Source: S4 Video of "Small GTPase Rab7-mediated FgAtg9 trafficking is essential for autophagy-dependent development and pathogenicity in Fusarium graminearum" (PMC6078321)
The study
The authors tag Atg9, a multispanning membrane protein of the autophagy machinery, in this wheat head blight pathogen, film it in living hyphae, and test what it does and what its movement depends on.

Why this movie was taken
It is one of a set of drug treatments; companion movies show DMSO (control) and latrunculin A (actin inhibitor). Here freshly harvested mycelium was treated with nocodazole, which destabilises microtubules (100 µM final). Green is GFP fused to the N-terminus of FgAtg9, expressed from the ToxA promoter; the grey image showing the hypha outline is probably transmitted light. The host strain (wild-type PH-1 or the FgATG9 deletion mutant) is not stated for this movie. Single panel, laser scanning confocal, 60 frames about 1 s apart; the printed clock runs from 0.178 s to 58.307 s. Scale bar 5 µm.

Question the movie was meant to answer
How does the GFP-FgAtg9 signal behave over about one minute when microtubules are disrupted?

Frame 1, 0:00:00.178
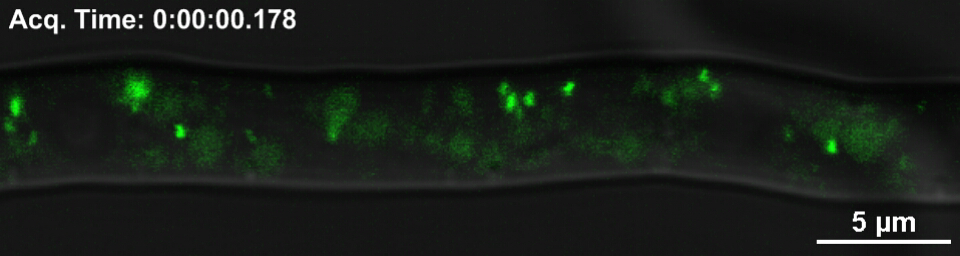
The hypha, a walled tube about 4 µm wide, carries FgAtg9 on membranes that appear here as GFP-FgAtg9 puncta. In yeast and mammals, Atg9 is a lipid scramblase embedded in small Golgi-derived vesicles, 30–60 nm across in yeast [PMC13534743]. A few of these vesicles help seed the phagophore, where Atg9 works with the lipid-transfer protein Atg2 to expand the membrane into an autophagosome, which then delivers cytoplasm to the vacuole. Atg9 must therefore travel between its reservoirs and assembly sites; in yeast the vesicles are described as diffusing there [PMC13534743]. In filamentous fungi, kinesins and dynein carry many organelles along microtubules over long distances, while actin and myosin also move cargo. Nocodazole should remove the microtubule tracks, so motion that persists would have to rely on something else, such as actin, diffusion or cytoplasmic flow, or on microtubules that survived the drug.

At this moment FgAtg9 is still concentrated in discrete puncta, just under half a micrometre across, some single and some clustered near the cell cortex, and in one larger bright body about 1 µm across near the left upper cortex. At that size each punctum could be a group of vesicles blurred together. Fainter rounded patches, mostly 1–2 µm wide with one near 3 µm at the right, are probably vacuoles holding GFP delivered by autophagy or membrane turnover, though out-of-focus membranes are possible. ToxA-driven expression may exaggerate the pools. A single frame cannot show whether the puncta are moving, or confirm that the microtubules are gone.

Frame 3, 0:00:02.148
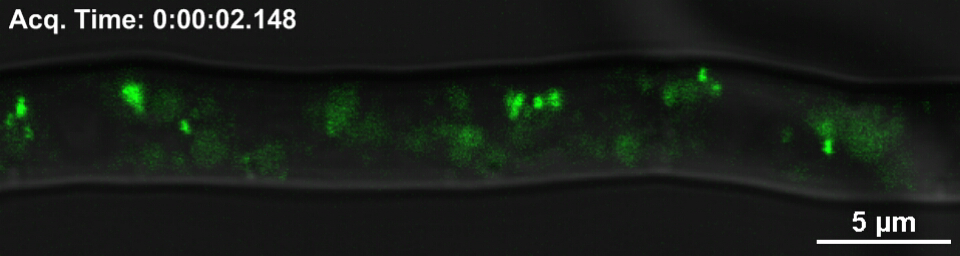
FgAtg9 carriers still move under nocodazole, but over these 2 s the steps are short and differ between neighbours. The clearest mover is the lone punctum near the upper cortex. It shifts about half a micrometre toward the neighbouring cluster in the first second, then a similar distance, mostly inward, in the next, ending beside the cluster's nearest punctum. That punctum edges the opposite way, so the gap between them shrinks from about 1.5 to 0.6 µm. The rest of the cluster rearranges and draws together, while the cortical pair farther right and the punctum beside the large faint patch barely move.

Such mismatched motion argues against bulk cytoplasmic flow or stage drift as the main cause. Actin-based transport, confined diffusion and residual microtubules all remain possible, because two steps cannot separate directed from random motion. The approach shows proximity, not fusion. The larger faint patches mostly hold position, consistent with bigger, less mobile compartments such as vacuoles.

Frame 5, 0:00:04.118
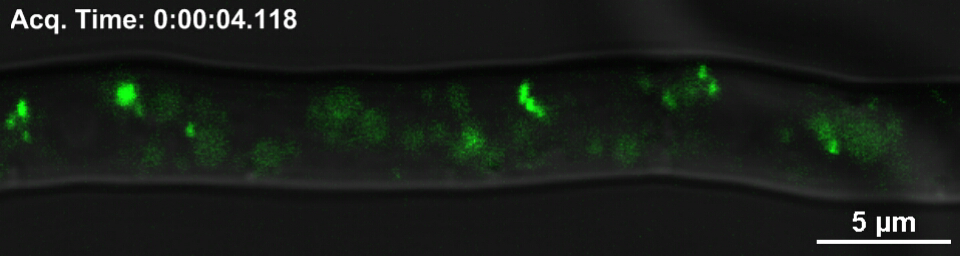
The FgAtg9 puncta near the upper cortex keep gathering, while most others stay local. Over 2 s the cluster goes from three bodies spread along about 2 µm of hypha, through two close pairs, to one bent chain about 1.5 µm long. Its outer members shift inward by roughly half a micrometre in the first second and less in the next. The carriers probably touch or lie within the resolution limit of each other. Tethering, a shared tubular membrane or chance encounter could all explain this, and one in-focus plane cannot show fusion.

The lone punctum farther left creeps only about 0.2 µm, and the cortical pair to the right again hardly moves, so the movement remains local rather than a flow of the whole cytoplasm. No punctum makes a clear long run, which fits loss of microtubule transport, but 4 s is too short to conclude that. The faint, probably vacuolar compartments change outline slightly, perhaps by shifting through focus.

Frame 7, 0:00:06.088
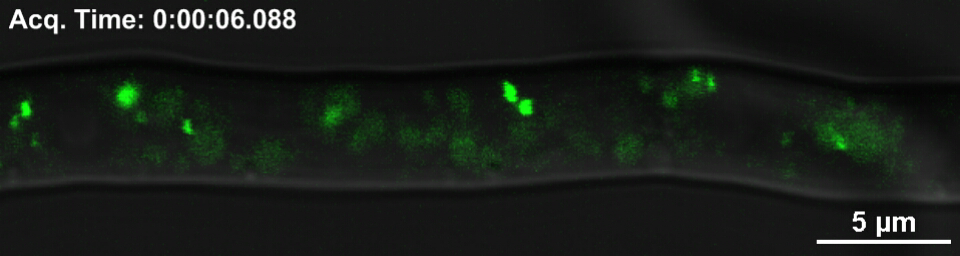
The FgAtg9 carriers in the central cluster loosen and re-pair, so their gathering is reversible within a second or so. By 5.1 s a small punctum sits apart from the bent chain, about 0.7 µm from the chain's former end toward the cortex. A second later two compact bodies remain, roughly 0.8 µm apart, probably because one of the chain's members joined the outlier. This weakens stable fusion as the reason they gathered and fits loosely tethered or transiently meeting carriers, though a changing focal plane could also alter their apparent number.

The cluster's centre shifts about half a micrometre left while the small puncta at the left edge creep right, again excluding uniform flow. The brightest punctum stays put, perhaps anchored, and the cortical pair drifts only about 0.3 µm. Some active force or diffusion still moves these carriers, but only locally. Brightness inside the faint, probably vacuolar patches comes and goes, consistent with membranes crossing the focal plane.

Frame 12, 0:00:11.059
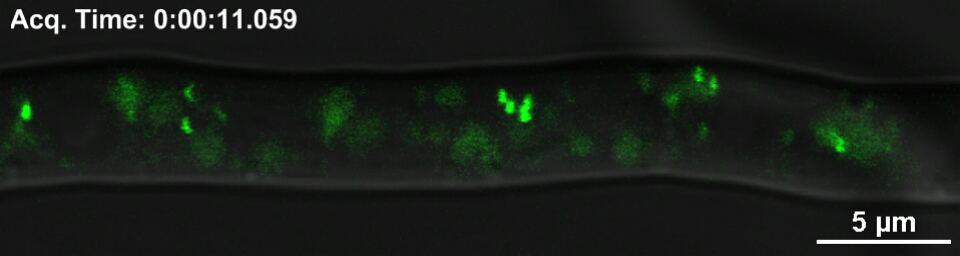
The FgAtg9 carriers in the central cluster keep swapping neighbours without dispersing, as if loosely held within about 2 µm. The two bodies seen at 6 s resolve into about four puncta. A middle one separates from the inner body by 8 s, sits beside the outer pair at 9 s, and is back with the innermost punctum by 11 s. The innermost carrier moves roughly 0.6 µm into the hypha and back, ending near where it began. Such reversals fit tethered or confined diffusion, or brief actin-based pulls, better than a sustained microtubule run. They also show that the compact bodies were contacts below the resolution limit, not fusion.

The large bright punctum to the left loses about 40% of its peak signal within a second and is only a faint patch by 11 s, probably by leaving focus, so my suggestion that it was anchored now looks weak. Nearby, a second punctum appears about 1.3 µm cortexward of an existing one by 11 s; arrival and refocusing cannot be separated. The right cortical pair stays local.

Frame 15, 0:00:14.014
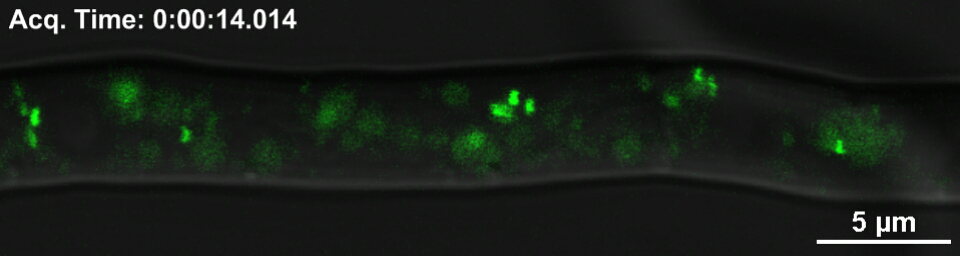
The central FgAtg9 carriers go through another round of meeting and parting without leaving their patch of cytoplasm, so nocodazole has not frozen them, but they still make no long run. The four puncta draw into two compact bodies about 0.6 µm apart by 12 s and stay that way for about a second. By 14 s they have separated into three, including a broader, dimmer body about 0.7 µm inward and to the left. That body probably came from one or both pairs, but its path is too ambiguous to assign. Its blur could mean motion during the scan or a shift in focus.

Local behaviour differs along the hypha. At the left edge, a punctum gains neighbours to form a loose chain. Farther right, the recently appeared cortexward punctum shifts about 0.4 µm inward while fading, and at 13 s a dim arm reaches out from the existing punctum toward that side. The newcomer may have moved on to touch it before leaving focus, so it was probably mobile rather than simply lost. The punctum beside the large, probably vacuolar patch stays within about 0.3 µm, perhaps tethered there. In yeast, autophagosomes assemble beside the vacuole, but nothing here identifies such a site.

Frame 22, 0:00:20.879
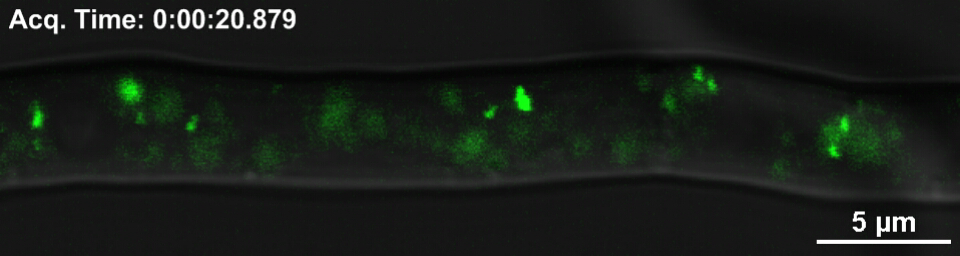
The central FgAtg9 carriers settle into a longer-lived association. After one more reshuffle up to 16 s, two bright bodies sit side by side and stay together to 21 s, shifting by no more than about half a micrometre. The earlier contacts lasted only a second or two, so tethering or a shared membrane is now more plausible here, though fusion remains unproven. A smaller companion is lost from view by 18 s, and a small punctum appears about 1.3 µm from the pair by 21 s. It brightens in place over a second, so it may have re-entered focus rather than travelled there.

Beside the large, probably vacuolar patch, a second punctum appears at 15 s, about 1 µm from the first, and both remain at its margin for 6 s. That strengthens the idea of retention at this compartment, perhaps by contact with its membrane, but shows no autophagosome forming. The right cortical pair stays local, and still no carrier makes a traceable long run.

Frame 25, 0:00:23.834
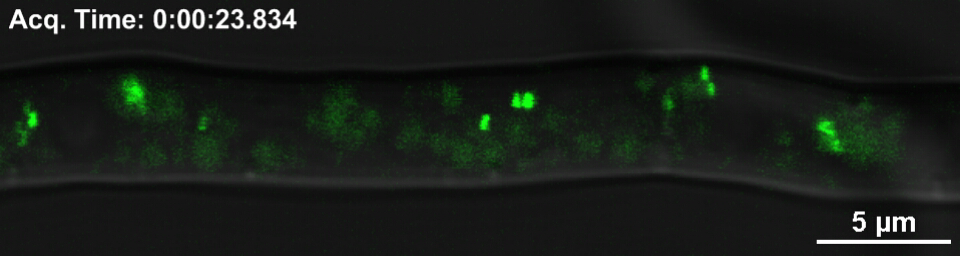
The two central FgAtg9 carriers now behave as a linked pair. Over 3 s they pivot by roughly 70°, from lying across the hypha to lying along it, while their centres stay about half a micrometre apart and the pair barely travels. Holding that spacing through the turn favours a tether, a shared membrane or adhesion over chance contact. The dip in signal between them argues against complete fusion. The turn is the same way at each step, but rotational diffusion of a loosely held pair could produce it without a motor; a brief actin-based pull is also possible.

The small punctum nearby brightens and shifts about 0.4 µm inward, away from the pair, so the link does not extend to every neighbour. At the large, probably vacuolar patch, the two puncta close into a bent chain but remain at its margin, again suggesting retention. Elsewhere displacements stay at about half a micrometre or less, with no traceable long run under nocodazole.

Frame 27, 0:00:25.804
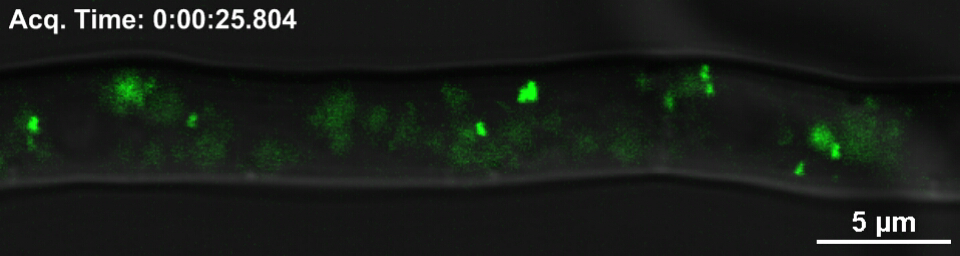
The linked FgAtg9 pair keeps turning and tightens. Its two bodies tilt about 40° off the hyphal axis in the first second, still roughly 0.45 µm apart, and by 25.8 s they make one compact, angular body with little dip between them. Keeping that spacing through another turn again supports a tether or shared membrane. The lost dip could mean closer packing, overlap in depth or fusion, and earlier bodies like this came apart again.

The small punctum nearby goes about 0.6 µm inward, then roughly 0.4 µm back. Such a reversal fits confined diffusion or brief opposing pulls better than a sustained run along a track.

At the large, probably vacuolar patch, one punctum stays sharp while its partner broadens and dims, probably leaving focus. A new punctum shows up about 1.5 µm away, toward the lower cortex. With no intermediate position, it could have refocused or made a fast run within one frame, so rapid transport under nocodazole is not excluded. The right cortical pair stays put.

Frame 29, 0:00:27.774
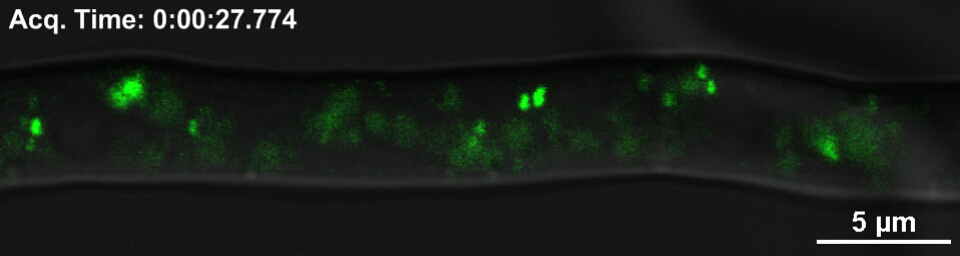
The linked FgAtg9 pair resolves again into two bodies, so the compact shape at 25.8 s reflected close packing or overlap in depth, unless a fused membrane divided within a second. The bodies sit about half a micrometre apart at 26.8 s and slightly farther by 27.8 s, with a clear gap in signal. That slight widening favours a flexible tether or adhesion over a rigid link, though a thin membrane bridge could go undetected.

The small carrier nearby becomes two-lobed, then leaves two faint spots about 0.6 µm apart, so it was probably two adjoining carriers separating as they left focus. The right cortical pair pivots about 25° and partly back at nearly constant spacing, which fits passive rotation of another linked pair.

The punctum toward the lower cortex creeps a fraction of a micrometre and fades, making refocusing likelier than fast transport for its appearance. At the probably vacuolar patch, one carrier persists but blurs. Motion continues under nocodazole, still local.

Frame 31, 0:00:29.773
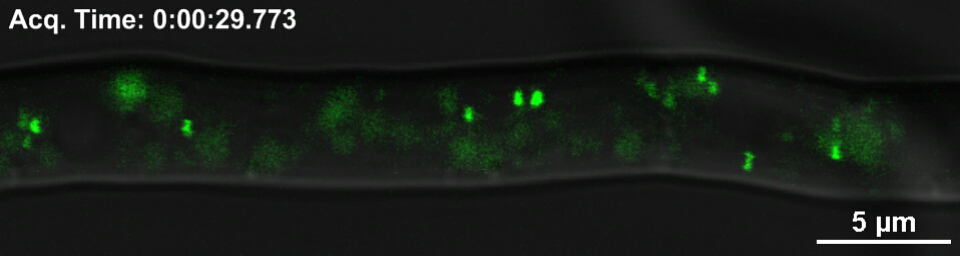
The linked FgAtg9 pair loosens along the hyphal axis: its bodies go from about 0.55 to 0.7 µm apart in 2 s, mainly because the left one drifts away. This fits a stretchable tether or the start of parting, but not rigid attachment. Of the two faint carriers nearby, one probably moved about 0.8 µm cortexward and returned to focus, then slipped slightly back, while the other dimmed.

The largest candidate step occurs near the lower cortex. A faint spot brightens slightly by 28.8 s and is gone a second later, when a sharp, two-lobed punctum appears about 1.3 µm along the hypha. If it is the same carrier, that is over 1 µm/s, fast for confined diffusion and suggesting actin-based or residual microtubule transport; refocusing remains possible.

The bright body near the left upper cortex fades to a round patch about 1.5 µm wide, probably because carriers over a vacuole left focus, since bleaching would not spare its neighbours. The carrier at the large vacuolar patch sharpens but stays, again consistent with retention.

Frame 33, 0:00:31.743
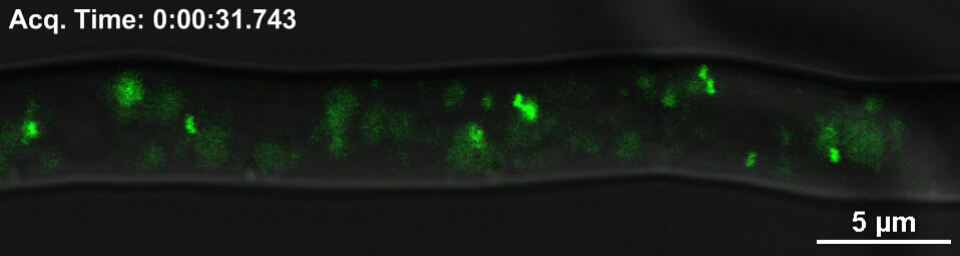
The linked FgAtg9 pair draws back together, so its loosening at 29.8 s was stretch rather than parting. The right body swings about half a micrometre inward and toward its partner, in two similar steps, while the left one barely moves. Spacing falls from about 0.7 to 0.55 µm and the two signals join again, which fits a flexible tether or membrane bridge more than chance contact. The swing could be diffusion about that link or a brief pull.

The two-lobed punctum near the lower cortex stays within about 0.2 µm and dims, so if it did make that fast step, it did not go on as a sustained run.

The small carrier left of the pair shifts slightly cortexward and fades. A faint spot and a brighter two-lobed body on a probable vacuole then appear, but neither can be traced to it. At the large vacuolar patch, the carrier briefly becomes a streak along the margin, perhaps several carriers or a tubule, then a sharp punctum returns nearby, again suggesting retention.

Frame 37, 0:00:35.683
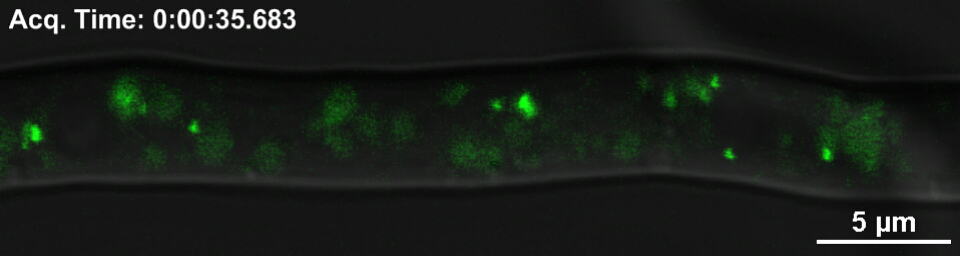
Under nocodazole the FgAtg9 carriers keep jostling in place, and the linked central pair stays together for another 4 s. Its bodies rock from oblique to side by side and back, about 0.4–0.5 µm apart as seen in this plane, while their centre moves only about 0.2 µm. The right body also dims and blurs, so it has probably tilted out of focus and the true spacing may be larger. This back-and-forth fits a flexible link with passive rotation better than steady motor pulling. The small carrier beside it shifts inward, then about half a micrometre toward the pair, without joining it.

The right cortical pair now breaks its quiet spell: it pivots by roughly 75°, about 60° of it in the last 2 s, as its inner partner blurs, probably leaving focus.

Near the lower cortex, a punctum creeps left and fades, then a sharp one appears about 0.8 µm from the starting position. If it is the same carrier, it took short steps, not a sustained run. The two-lobed body over the central vacuole dims, returns in place, then disappears, which suggests movement in depth. At the large vacuolar patch, one carrier persists within 0.3 µm, again consistent with retention.

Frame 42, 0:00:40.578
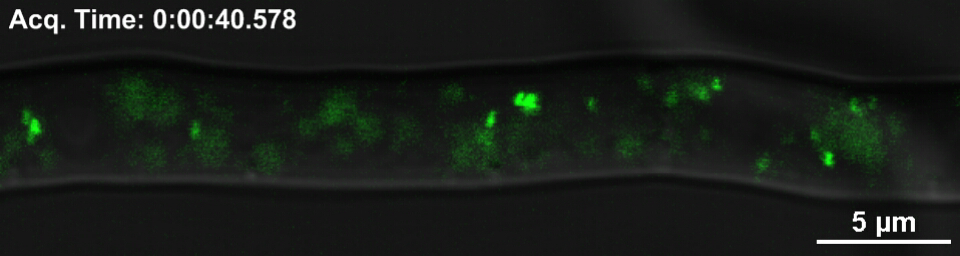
The FgAtg9 carriers stay mostly local under nocodazole, but one makes a short one-way trip. Near the lower cortex, a punctum moves about 0.4 then 0.6 µm along the hypha toward the large, probably vacuolar patch, then fades; a faint body shows up slightly farther on by 40.6 s. Two successive steps could come from actin-based or residual microtubule transport, though diffusion can produce them too.

At that patch, one carrier persists while others appear along its margin, extending the case for retention, although refocusing could reveal them.

The central pair still holds together. Its small neighbour stretches and slips about half a micrometre inward, mostly in the last second, so it remains independent. At the left edge, a bright body keeps its dimmer companions as they rearrange, like another loosely tethered group.

Near the left upper cortex, a round, probably vacuolar body broadens and dims over 2 s. It probably left focus; fusion with its fainter neighbour, diluting the GFP, is possible but unproven.

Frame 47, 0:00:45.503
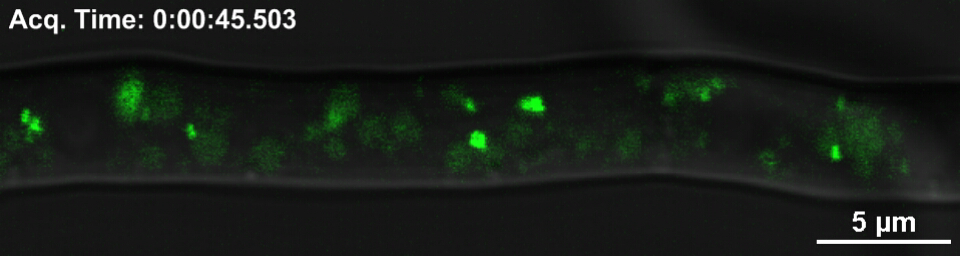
The FgAtg9 carriers near the hyphal centre keep exchanging company without a long run. At 42.5 s a bright body appears over the vacuolar patch below the linked pair, about 1 µm from where the pair's small neighbour had been. That resembles a jump, but the patch had already brightened at this spot a second earlier and the small punctum reappears separately nearby, so a second carrier group probably rose into focus. It then stretches and compacts within about 0.4 µm, as if held at the vacuole. The small neighbour ends nearly 1 µm farther from the pair, mostly by short steps, so it was never tethered there. At 44.5 s the pair looks like a chain because a faint third body shows at its left end; the two bright bodies keep their spacing of about 0.45 µm, so a dim carrier probably came briefly beside them or into focus, and the link itself did not stretch.

The traveller near the lower cortex stalls and fades. At the large vacuole, one carrier stays within about 0.3 µm. The round body near the left upper cortex brightens again, still distinct from its neighbour, so my earlier fusion-and-dilution suggestion now looks unlikely; movement through focus fits better.

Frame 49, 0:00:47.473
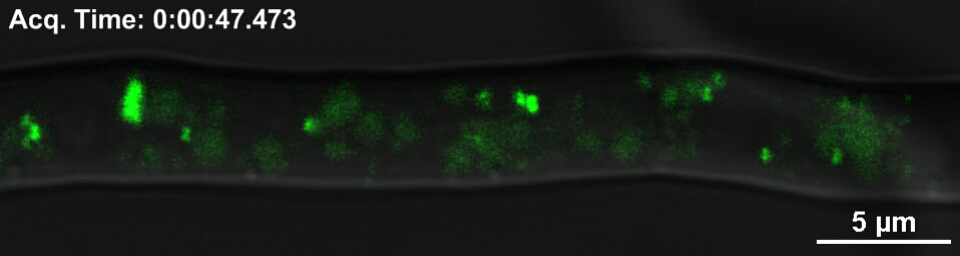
The FgAtg9 membranes near the left upper cortex come sharply into view. Over 2 s the diffuse oval body narrows and brightens into a dense bar about 1.7 µm long and 0.7 µm wide, lying across the hypha, mostly in the last second. Its centre hardly moves. A packed row of carriers, or a flattened membrane turning edge-on, may have risen into focus; rapid recruitment of FgAtg9 is less likely. My description of this body as vacuolar therefore looks doubtful, since the earlier blur could hide such a cluster.

Conversely, the bright carrier over the central vacuolar patch stretches, then vanishes and leaves only faint signal, so its hold there was brief or it left focus. Its small neighbour moves about half a micrometre toward the pair, then half a micrometre cortexward, again without commitment to a track. The pair reopens but stays about half a micrometre apart.

Near the lower cortex, a faint spot sharpens in place, probably the stalled traveller refocusing. Still no carrier makes a traceable long run under nocodazole.

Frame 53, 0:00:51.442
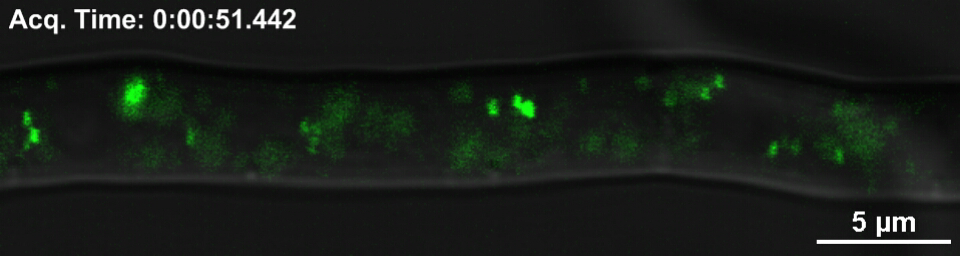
The FgAtg9 membranes near the left upper cortex soften from their dense bar but stay elongated across the hypha. The bar shortens from about 1.6 to 1.3 µm within a second, lengthens again to nearly 1.5 µm at 49.5 s, and ends near 1.1 µm with a dimmer fringe, all in the same place. Length that rises and falls this quickly weakens rapid FgAtg9 recruitment and fits a packed group or flattened membrane tilting through focus.

Near the lower cortex, the carrier steps about 0.7 µm left, then nearly 0.8 µm back, and afterwards only creeps. If it is one carrier, that reversal suggests diffusion or brief opposing pulls, not a sustained run. The central pair's small neighbour moves about 0.7 µm toward it in the first second, then stays roughly 0.65–0.95 µm from the pair's nearer body, perhaps held loosely.

At the large vacuolar patch, the margin carrier is lost from view for about three seconds, apart from a faint glimpse at 49.5 s, and one reappears at almost the same spot. That suggests retention with movement in depth, although a replacement is possible.

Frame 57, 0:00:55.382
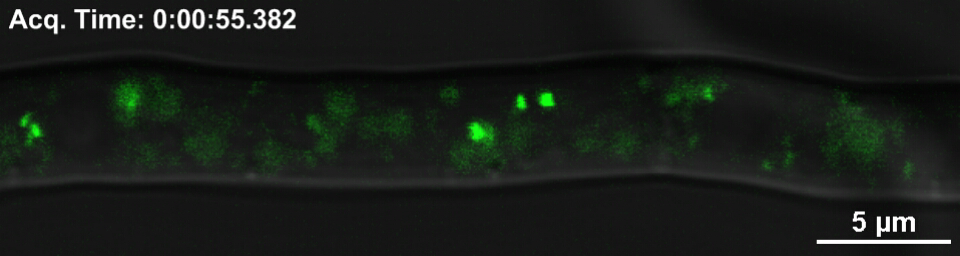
The two central FgAtg9 bodies first gain a close neighbour, then stretch apart. The small neighbour closes from about 0.95 to 0.55 µm from the nearer body by 52.4 s, then drops out of view within a second. It was much the dimmest of the three, and the two bodies left are a brighter right one and a weaker left one, with about the signal each had before. The neighbour therefore probably left focus and the original pair remained; merging of two bodies into one is less likely. The pair then widens from about 0.6 to nearly 1 µm, mostly in the last second. This is its widest separation so far, so the link is extensible or parting.

Over the central vacuolar patch, a bright group appears at 53.4 s, vanishes, and returns within about 0.3 µm. This favours a resident group moving in depth over the brief hold I suggested earlier.

At the large vacuolar patch, the long-lived margin carrier disappears and does not return, so retention there may be temporary. Still no sustained run is traceable under nocodazole.

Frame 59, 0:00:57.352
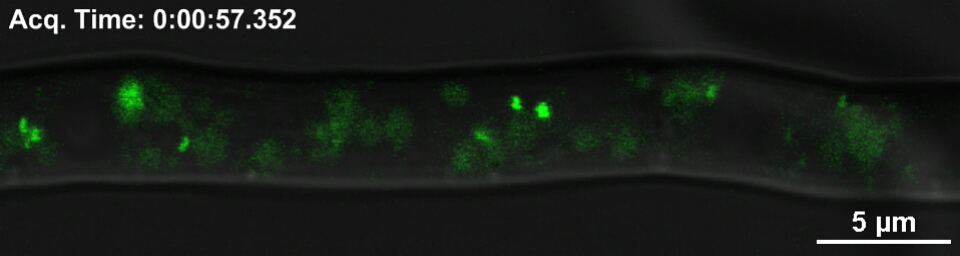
The two central FgAtg9 bodies now move more independently, which weakens the case for a link between them. In the first second the right body shifts about half a micrometre inward while the left one slips roughly 0.25 µm cortexward and left; in the next, the right barely moves and the left drifts back inward. They stay about 1 µm apart, about twice the pair's usual spacing. The left body remains the weaker of the two, as before, so these are probably the same carriers. Either they are parting or their link can stretch this far; two steps cannot say which.

The group over the central vacuolar patch dims to a small streak within about 0.3 µm, again fitting resident membranes moving in depth. Farther left, a punctum sharpens in place at another patch's margin, probably refocusing, while the faint carriers near the right lower cortex fade.

FgAtg9 thus remains mobile but local, with no sustained run traceable over nearly a minute. Attributing that to microtubule loss requires the DMSO control and evidence that the microtubules were gone.

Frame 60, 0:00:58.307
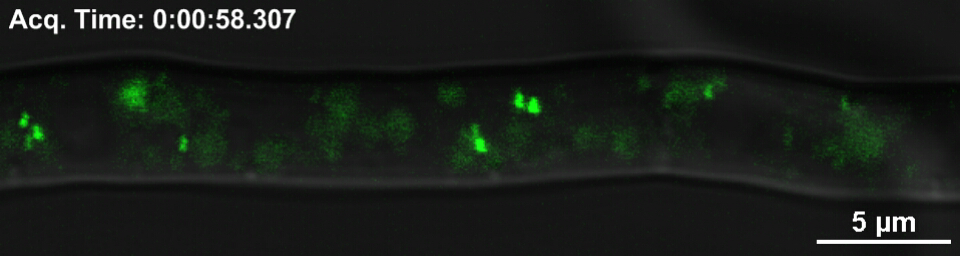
The two central FgAtg9 bodies come back together. Their spacing falls from about 1.0 to 0.6 µm within a second, mainly because the right body moves about 0.4 µm toward its partner and slightly cortexward. Returning close to the pair's usual spacing fits an extensible tether or membrane bridge, although a chance re-encounter of confined carriers could look the same.

Over the central vacuolar patch, the dim streak gives way to a bright body with a faint tail, about 0.4 µm away, again consistent with resident membranes moving through focus. At the left edge, two touching bodies separate slightly but stay neighbours.

The movie thus ends with FgAtg9 carriers still mobile under nocodazole, gathering and separating locally without a traceable long run. Actin-based pulls, diffusion and surviving microtubules all remain possible; the latrunculin A and DMSO movies are needed to weigh them.

